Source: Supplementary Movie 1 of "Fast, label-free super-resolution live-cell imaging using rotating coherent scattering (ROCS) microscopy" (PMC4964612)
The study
The authors build a label-free microscope in which a 488 nm laser, totally reflected at the coverslip, circles the sample once per camera exposure. The reflected beam is blocked, so only scattered light is collected. They test it on living mouse macrophages and on helical bacteria.

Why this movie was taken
It is a live-cell example. An untreated, living macrophage (the paper uses the J774 mouse line) is filmed with 350 nm silica (SiO2) beads in the chamber. There is no dye: brightness is light scattered where the refractive index changes near the coverslip, shown with the 'Cyan Hot' colour table (black, blue, cyan, white). Part of the fine speckle can be an interference effect. Single panel. Images were recorded at 63 Hz; the file has 498 frames over 141.6 s by the printed clock, so about 0.285 s between frames, labelled 3x real time. Scale bar 2 µm.

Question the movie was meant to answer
How do the cell edge, its filopodia, the cell interior and the beads behave over time, and does image brightness change during long recording?

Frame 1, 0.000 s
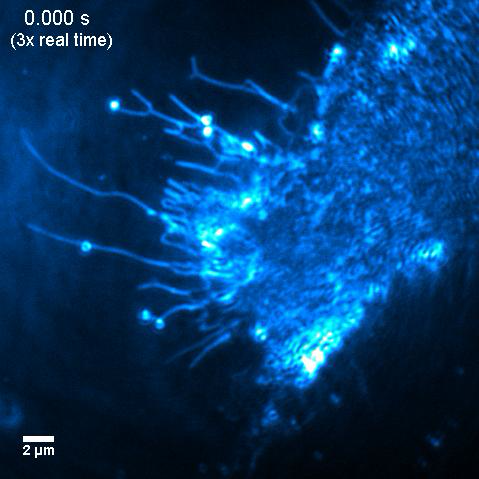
This is the adhering underside of a living J774 macrophage, a phagocyte that searches its surroundings with filopodia. From other work, each filopodium is a membrane tube around a bundle of parallel actin filaments: polymerisation at the tip extends it, while rearward actin flow and motors pull it back. Receptors on its surface can hold a particle, and retraction can then bring the catch to the cell body for engulfment. The silica beads act as prey here, and with no dye to bleach, the movie can test how filopodia, edge, interior and beads behave over two minutes.

At the start the cell is well spread and strongly polarised. One margin carries a dense fringe of short filopodia and several long, curved ones, the longest reaching roughly 10 µm, some of them forked. The opposite margin is smooth and almost bare, with a strongly scattering patch that may be folded or closely attached membrane. Bead-like bright spots sit at filopodial tips, along one shaft and near the cell edge, so contact has probably already been made, though one frame cannot prove binding. The interior's mottling probably combines organelles, cortex and adhesion structure, with some interference speckle.

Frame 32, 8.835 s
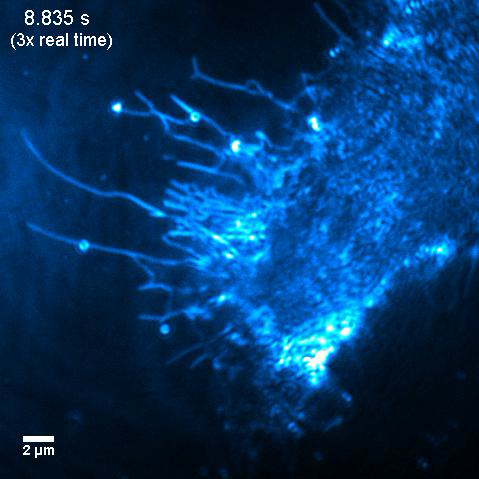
The macrophage remodels its short processes within seconds while its longest filopodia hold nearly still. The tips of the two longest stay put, and the bead on one shaft barely shifts, so they are probably anchored or under balanced extension and pull.

Among the forked filopodia, one bead of the close pair appears to travel about 2 µm toward the cell, fastest in the first three seconds (roughly 0.4–0.5 µm/s), then slows near the edge. Its partner ends slightly farther out, so the inward motion is local, not a whole-cell shift. Retraction driven by actin flow or motors is plausible; sliding along the membrane is another possibility.

Nearby, the upper edge loses a strip of close contact, leaving thin strands. The dense fringe now resolves into parallel filopodia reaching deeper inward, probably because membrane between them withdrew or lifted. Lower down, one of two neighbouring beads disappears from view by 3 s, and a side link joins a short filopodium to a long shaft by 6 s, perhaps through branching or lateral contact. Faint membrane loops spread beyond the lower corner.

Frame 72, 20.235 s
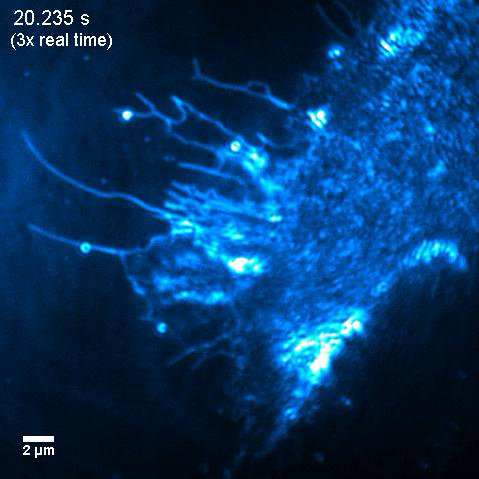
The macrophage is now carrying beads of the forked group inward along filopodia that do not themselves shorten. The remaining shaft bead there covers about 3 µm in 11 s (roughly 0.3 µm/s), while the tip of its filopodium stays in place. The bead ahead of it, at the cell edge, moves about 1.5 µm deeper. The outermost bead creeps in by under 1 µm, leaving a short stub beyond it. This favours transport along the shaft over whole-filopodium retraction. Membrane receptors coupled to rearward-flowing actin could do it, but the run is several times faster than the 1–5 µm/min (0.02–0.08 µm/s) reported for actin flow in protrusions of other cells (PMC2518865), so a motor or pull on the membrane may add to it.

The bead on the lower long filopodium behaves differently: it runs about 1 µm inward by 10–14 s, then returns to its starting place by 20 s. A loosely held bead sliding back and forth along the membrane would do this.

The two longest filopodia keep their tips, but the lower one's base swings toward the fringe, so the anchored shaft now bends. Below it, broad membrane veils replace several short processes from about 16 s, and a brief patch at the lower filopodial pair fades, perhaps a ruffle touching down then lifting. The lower corner's loops give way to a tapered extension. The cell shows no obvious overall dimming.

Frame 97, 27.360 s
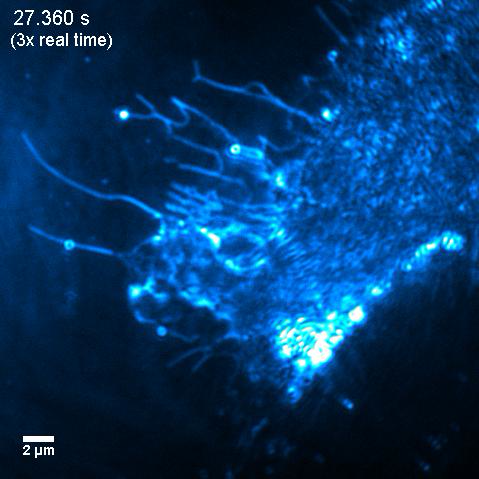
The macrophage's bead transport is uneven, and its filopodia do not only draw beads inward. The bead on the lower long filopodium keeps drifting outward after its return, by a further 1 µm or so, mostly by 24 s, while the tip stays in place. The inner bead of the forked group, carried inward before, now stalls near the edge. Loose or intermittent coupling to rearward-flowing actin would explain both, with outward drift probably coming from sliding on mobile membrane.

The cell also reorganises its contact with the glass. The veils below the fringe break up into a mesh of thin loops and bright nodes, including a ring about 3 µm across, perhaps folded ruffles with gaps lifted off the surface. The tapered extension at the lower corner disappears by about 24 s, leaving a compact, granular patch; retraction or lifting out of the evanescent field would both fit. The upper edge also recedes, exposing more of a filopodial shaft, while the long filopodia keep their tips.

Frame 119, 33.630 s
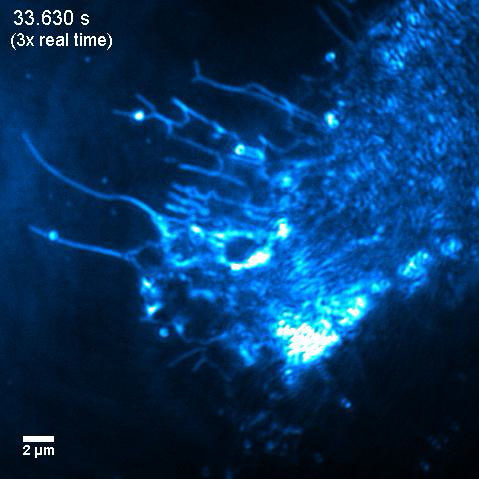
The macrophage moves two beads in opposite directions at the same time, so transport is set filopodium by filopodium. The outermost bead of the forked group waits until about 30.5 s, then steps inward, covering about 1 µm overall and leaving a longer bare stub beyond it. Stop-and-go coupling to rearward actin flow would fit. The bead on the lower long filopodium shifts out, back, then out again, ending about 1.2 µm nearer a tip that stays put. This strengthens the case for loose attachment and sliding on mobile membrane.

The mesh below the fringe opens up as its outer loop draws inward, leaving the neighbouring bead nearly in place. The ring within it becomes a tighter, strongly scattering rim around a gap about 2 µm wide. A closing ruffle or macropinocytic cup is possible, but uptake is not shown. Along the smooth margin, the continuous contact band separates into patches, probably as folded membrane locally lifts or rearranges.

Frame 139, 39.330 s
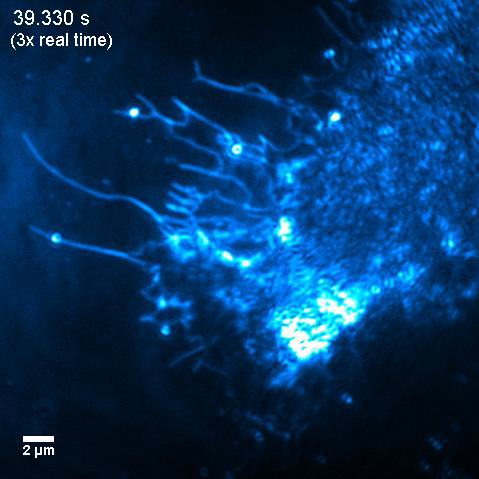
The macrophage takes apart the ring it had built below the fringe. The strongly scattering rim weakens from about 35.6 s and flattens by 37 s into an open arc with a few bright nodes, while thin strands now cross the former gap. No enclosed vesicle appears, which favours a ruffle unfolding or losing close contact over the macropinocytic cup I raised earlier, although closure above the evanescent field would be missed.

Below it, the loose membrane collapses into a star of thin processes. The lower long filopodium's forked base straightens into a longer exposed shaft with its tip still fixed, probably as the membrane around its root withdraws and pulls on it.

Bead transport nearly stalls: the outermost bead of the forked group slips back outward by roughly 0.4 µm, and the one on the lower shaft backs inward by a similar amount. Such small reversals again suggest loose coupling to actin flow.

Along the smooth margin, the separate contact patches spread and weaken, while the large neighbouring patch persists and its lower tip extends slightly.

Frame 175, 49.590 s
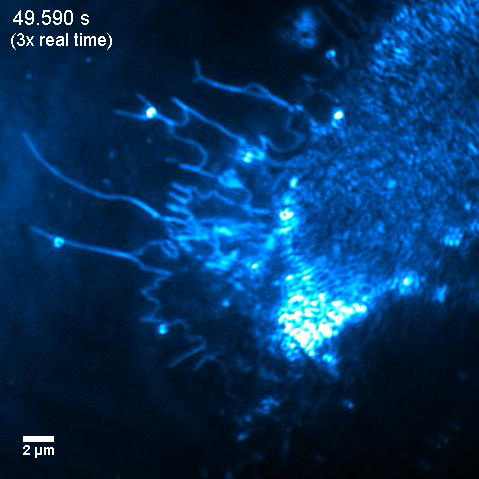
The macrophage withdraws loose membrane from the glass while its anchored filopodia stay out. Below the fringe, the star of processes thins by about 43 s into one zigzag thread running past the neighbouring bead, which barely moves. The kinks probably mark points that still adhere, as in the retraction fibres other cells leave behind. The former ring's bright arc dissolves into parallel strands. Along the smooth margin, scattered contact patches disappear, leaving a narrower, sharper edge; the large patch becomes more granular and loses its lower taper, then puts out a small new point by 48 s.

The outermost bead of the forked group resumes its inward run, about 1 µm in 5 s, then stops where the shaft forks. It also becomes steadier: its jitter from view to view falls from about 0.2 µm while it travelled to about 0.07 µm after 46 s. It has therefore gained a firmer hold, either at the branch itself or by sticking to the glass there. The lower-shaft bead, by contrast, still jitters by about 0.25 µm and shuttles in and out by up to 1 µm with little net gain, which fits loose tethering and sliding along the tube. The inner bead merges into a scattering patch about 0.8 µm farther in, possibly gathered membrane, but engulfment is not shown.

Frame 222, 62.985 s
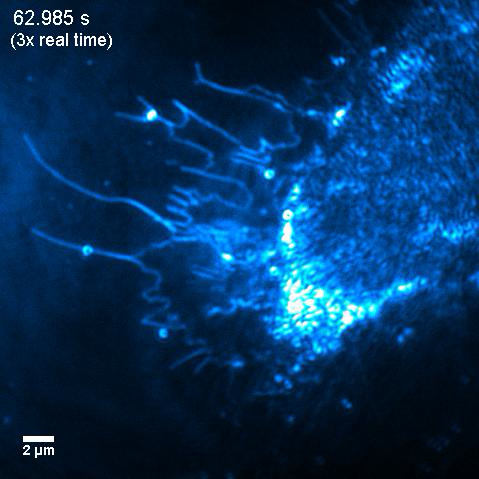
The macrophage resumes inward transport on two filopodia while a third stays arrested. The lower-shaft bead, which had only shuttled, travels about 1.7 µm inward between 52 and 58.4 s (roughly 0.25 µm/s), then stops with the filopodial tip still fixed. That steady run suggests firmer coupling to rearward actin flow, so this bead was not permanently a loose slider. The outermost bead of the forked group remains at its fork. Other bead-like particles appear for a single view and vanish, as freely diffusing silica would, which supports real tethering of the persistent beads.

The inner bead separates from the scattering patch and ends about 1.7 µm nearer the cell body, while the patch resolves into parallel strands; it had not been visibly engulfed.

Basal membrane keeps withdrawing: a gap widens behind the upper filopodia, leaving thin bridging strands. The large patch becomes less intense from about 56 s and loses its lower point, probably through flattening or weaker contact. A striped area brightens near the upper edge by 60.7 s, perhaps renewed close contact, so these are local changes rather than general dimming.

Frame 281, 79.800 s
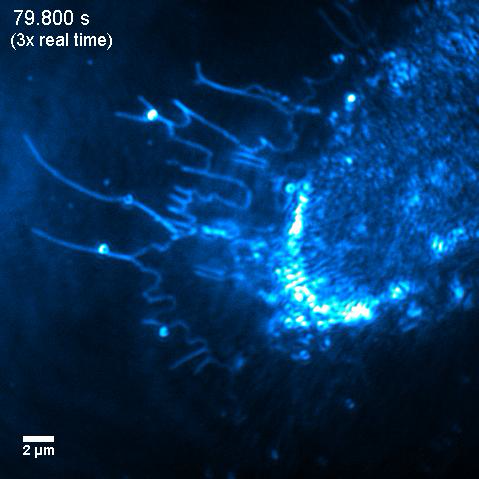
The macrophage pulls its contact with the glass back into a narrow rim while two beads move inward along a network that stays anchored. The large contact patch contracts from a broad field into a thin crescent around the dimmer interior, mostly after 71 s. Membrane lifting or cortical actomyosin contraction is plausible. The sheet behind the long filopodia shrinks to strands, and the zigzag thread now extends farther past its almost stationary bead, supporting retraction-fibre-like tethers pinned at their kinks. Small patches along the smooth margin come and go, probably brief ruffle contacts.

The inner bead creeps about 1.6 µm inward (roughly 0.1 µm/s), reaching the crescent's upper end, still without visible engulfment. The lower-shaft bead slips about half a micrometre outward until 67 s, then turns and moves steadily inward, about 1.7 µm by 79.8 s (roughly 0.13 µm/s). Its jitter is about half what it was during the earlier shuttling, so it is probably now bound more tightly and carried more continuously. The outermost bead stays motionless at its fork. A bead seen on the upper long shaft at 79.8 s was absent one view earlier, and loose beads had been drifting near these filopodia in the preceding seconds, so it is probably a passing contact, not a capture. Persistent beads remain bright, so the patch's loss is local.

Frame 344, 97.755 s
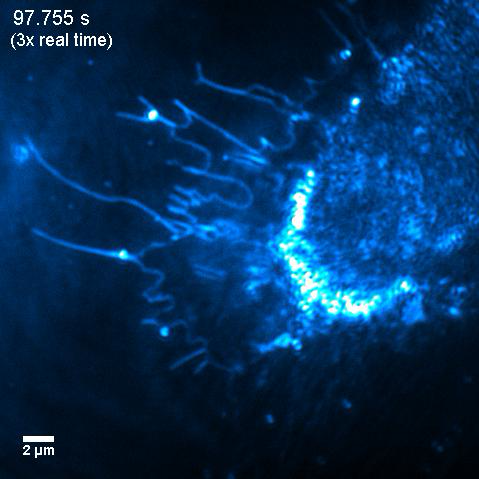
The macrophage gathers its contact with the glass into a sharper, more continuous crescent, while the threads outside it hardly move. Granular membrane in front of the crescent fades and its lower arm joins up, which fits continued withdrawal or lifting of the basal membrane, perhaps under cortical tension. The still zigzag threads look more like passive tethers than searching filopodia. From about 91.8 s a small pointed contact forms outside the lower corner, so the edge can still touch down locally.

The lower-shaft bead keeps creeping inward, about 1.5 µm by 95 s (roughly 0.1 µm/s), then slips back about 0.3 µm, stopping roughly 1 µm short of the fork. The other bead stays locked at its own fork. The inner bead rests at the crescent's end, then can no longer be distinguished by 97.8 s; uptake, lifting or overlap with bright membrane could explain this. The bead on the upper shaft is gone by the next view and drifts free beside it, so it was never held. The crescent stays bright, arguing against general dimming.

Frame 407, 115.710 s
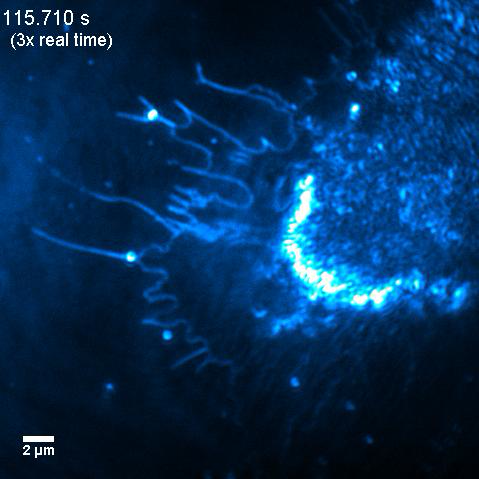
The macrophage keeps tightening its basal contact, and its upper long filopodium breaks up. Between about 110.5 and 112.5 s a swelling forms roughly 6 µm from the old tip while the shaft beyond it thins. By 114.5 s that outer stretch is a string of knots joined by faint thread, and by 115.7 s little remains beyond a new blunt end except faint spots at fixed places along the old path. Lifting would leave no such fixed spots on the glass, so local thinning and breakage of the membrane tube is more likely, perhaps after its actin core failed. In other cells, retraction fibres break into strings of small membrane beads within minutes (PMC11473597). A loose bead touched the tip from about 108.5 s, but whether it triggered the break is not shown. The inner shaft, the lower filopodium and the crescent stay bright.

The crescent's outward kink smooths into a continuous arc by about 104 s, while granular membrane in front of it fades. The pointed contact below frays and pulls back, as expected if cortical tension draws in or lifts weakly held membrane; part of the lower arm instead links to new patches along the smooth margin.

The lower-shaft bead idles until about 106 s, then moves about 0.7 µm inward, ending roughly half a micrometre from the fork. At the upper edge, a bead-like particle creeps about 1.5 µm toward the cell (roughly 0.08 µm/s), a speed that fits actin flow; engulfment is not shown.

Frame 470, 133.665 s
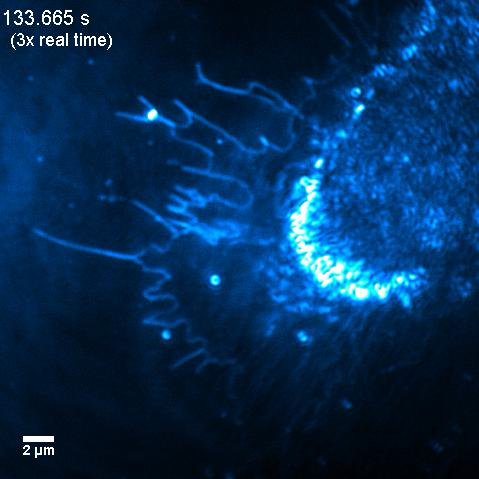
The macrophage pulls one bead off its filopodium in a sudden hop toward the cell body. The lower-shaft bead slips back slightly near 121 s, then reaches the fork by 128.0 s. In the next two views it moves 1.6 and 1.1 µm, pauses for about half a second, then hops another 1.4 µm: some 4.4 µm in 1.4 s, at up to about 6 µm/s. It can be followed through every view, so it is the same bead. The three hops point along nearly the same line, which favours a pull by a very thin or raised strand over random drift, although none is visible. Actin flow is far too slow for this, while release of a taut membrane tether or a fast motor would fit. The fork and filopodial tip do not recoil. The bead then lingers within about 0.5 µm, so something still holds it.

The upper long filopodium breaks again: from 130.8 s a gap opens in mid-shaft, and the isolated outer piece, about 2 µm long, shrinks within 3 s into small dots that stay on the glass. The second such break supports fragmentation of the tube over lifting.

Below the crescent, a bead moves roughly 3 µm toward the cell by 130.5 s (about 0.2 µm/s) among faint fibres, then pauses. The upper edge draws into a narrow chain of contacts leading to the crescent, which broadens and shifts inward about 0.5 µm, while patches beyond its lower arm fade. The bead locked at the other fork stays bright, against general dimming.

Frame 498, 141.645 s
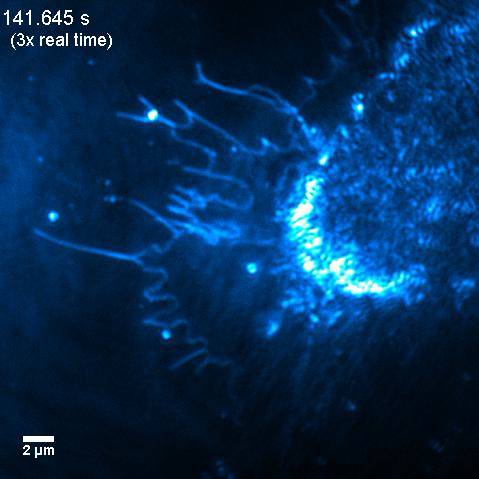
The macrophage ends the recording still drawing particles toward its body. The bead pulled off the lower fork moves another 2.5 µm inward in 8 s (roughly 0.3 µm/s), with one brief backstep. A free 350 nm bead should wander much farther between views, so this small, biased stepping supports a hold by a raised or very thin process that is not visible here. The bead below the crescent creeps about 1.2 µm into the granular margin; engulfment is not shown.

Contacts along the upper edge separate as patches between them fade, while the root of the upper filopodia gathers into a brighter tract reaching the crescent. Tension drawing membrane and shafts together there is plausible. Below the crescent, a small new contact strengthens after 139 s. The broken upper filopodium keeps its shortened end, and the dots left beyond it stay in place on the glass.

The zigzag threads and fork-held bead stay put. That bead and the crescent remain bright after 141 s, so brightness losses were local, without obvious general fading. Loose beads brush the lower filopodium at about 138 and 141 s, but the shaft is empty in the last view and a bead lies 1.5 µm from its tip: contact alone does not guarantee capture.

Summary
The macrophage searches its surroundings with filopodia, slender membrane processes that in other work contain actin bundles. Here they hold silica beads while their tips mostly stay anchored. Over the first 20 s, beads of the forked group travel inward along unshortened shafts at about 0.3 µm/s, faster than the actin flow of 1–5 µm/min reported in other cells' protrusions (PMC2518865), so flow alone may not explain it. The lower-shaft bead shuttles instead: in and back by 20 s, outward until about 33 s, then in and out until 52 s. It runs inward at 52–58 s and, from 67 s, creeps toward its fork. The outermost bead locks at its own fork from about 46 s. Meanwhile veils and a ring below the fringe form (16–34 s), then come apart, leaving kinked threads by 43–50 s. After 71 s the basal contact narrows to a bright crescent, probably through membrane lifting or cortical contraction. The upper filopodium breaks into fixed dots in two steps, at 110–116 s and 131–134 s. At 128 s the lower-shaft bead leaves its fork, hopping 4.4 µm toward the cell in 1.4 s. Engulfment is never shown.

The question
The movie largely answers this near the glass. The cell's contact area shrinks by about a third (roughly 330 to 220 µm²), tips mostly hold until one filopodium breaks, and tethered beads step, reverse, lock or hop. The interior speckle rearranges within a third of a second. The same measure in the paper's fixed-cell movie hardly changes over its length, so the living cell's movement is real, although it cannot be assigned to organelles, cortex or cytosol.

Image brightness drops about 18% over the whole frame, but mainly because the cell leaves the glass. The inner part of the upper filopodium is unchanged from 94 to 128 s, the crescent stays bright, and an unsaturated bead beside the zigzag thread loses under 10% in display units. That argues against strong general fading. Attachment mechanism, uptake and events above the evanescent field remain unanswered.

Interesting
One bead locks at a filopodial fork: its view-to-view jitter falls from about 0.2 to under 0.02 µm. The other keeps jittering near its fork, then leaves, so branch points do not simply trap cargo; the first may have stuck to the glass. The lower-shaft bead also grows steadier over time, which suggests tightening bonds. Tracking many beads in height as well as position, with actin labelled, would separate these.

The bead's hops reach about 6 µm/s along one line, far faster than actin flow. A taut, unseen membrane tether or a fast motor could pull it. A membrane label imaged in depth, with actin or motors inhibited, would test this.

The upper filopodium swells, thins and breaks, leaving dots on the glass, resembling the membrane beads left by breaking retraction fibres elsewhere (PMC11473597). The breakage is clear; its trigger could be tension as the cell withdraws, actin loss, a passing bead or stress from 488 nm light. Membrane and actin labels would show which fails first, and varying light dose would test photodamage.

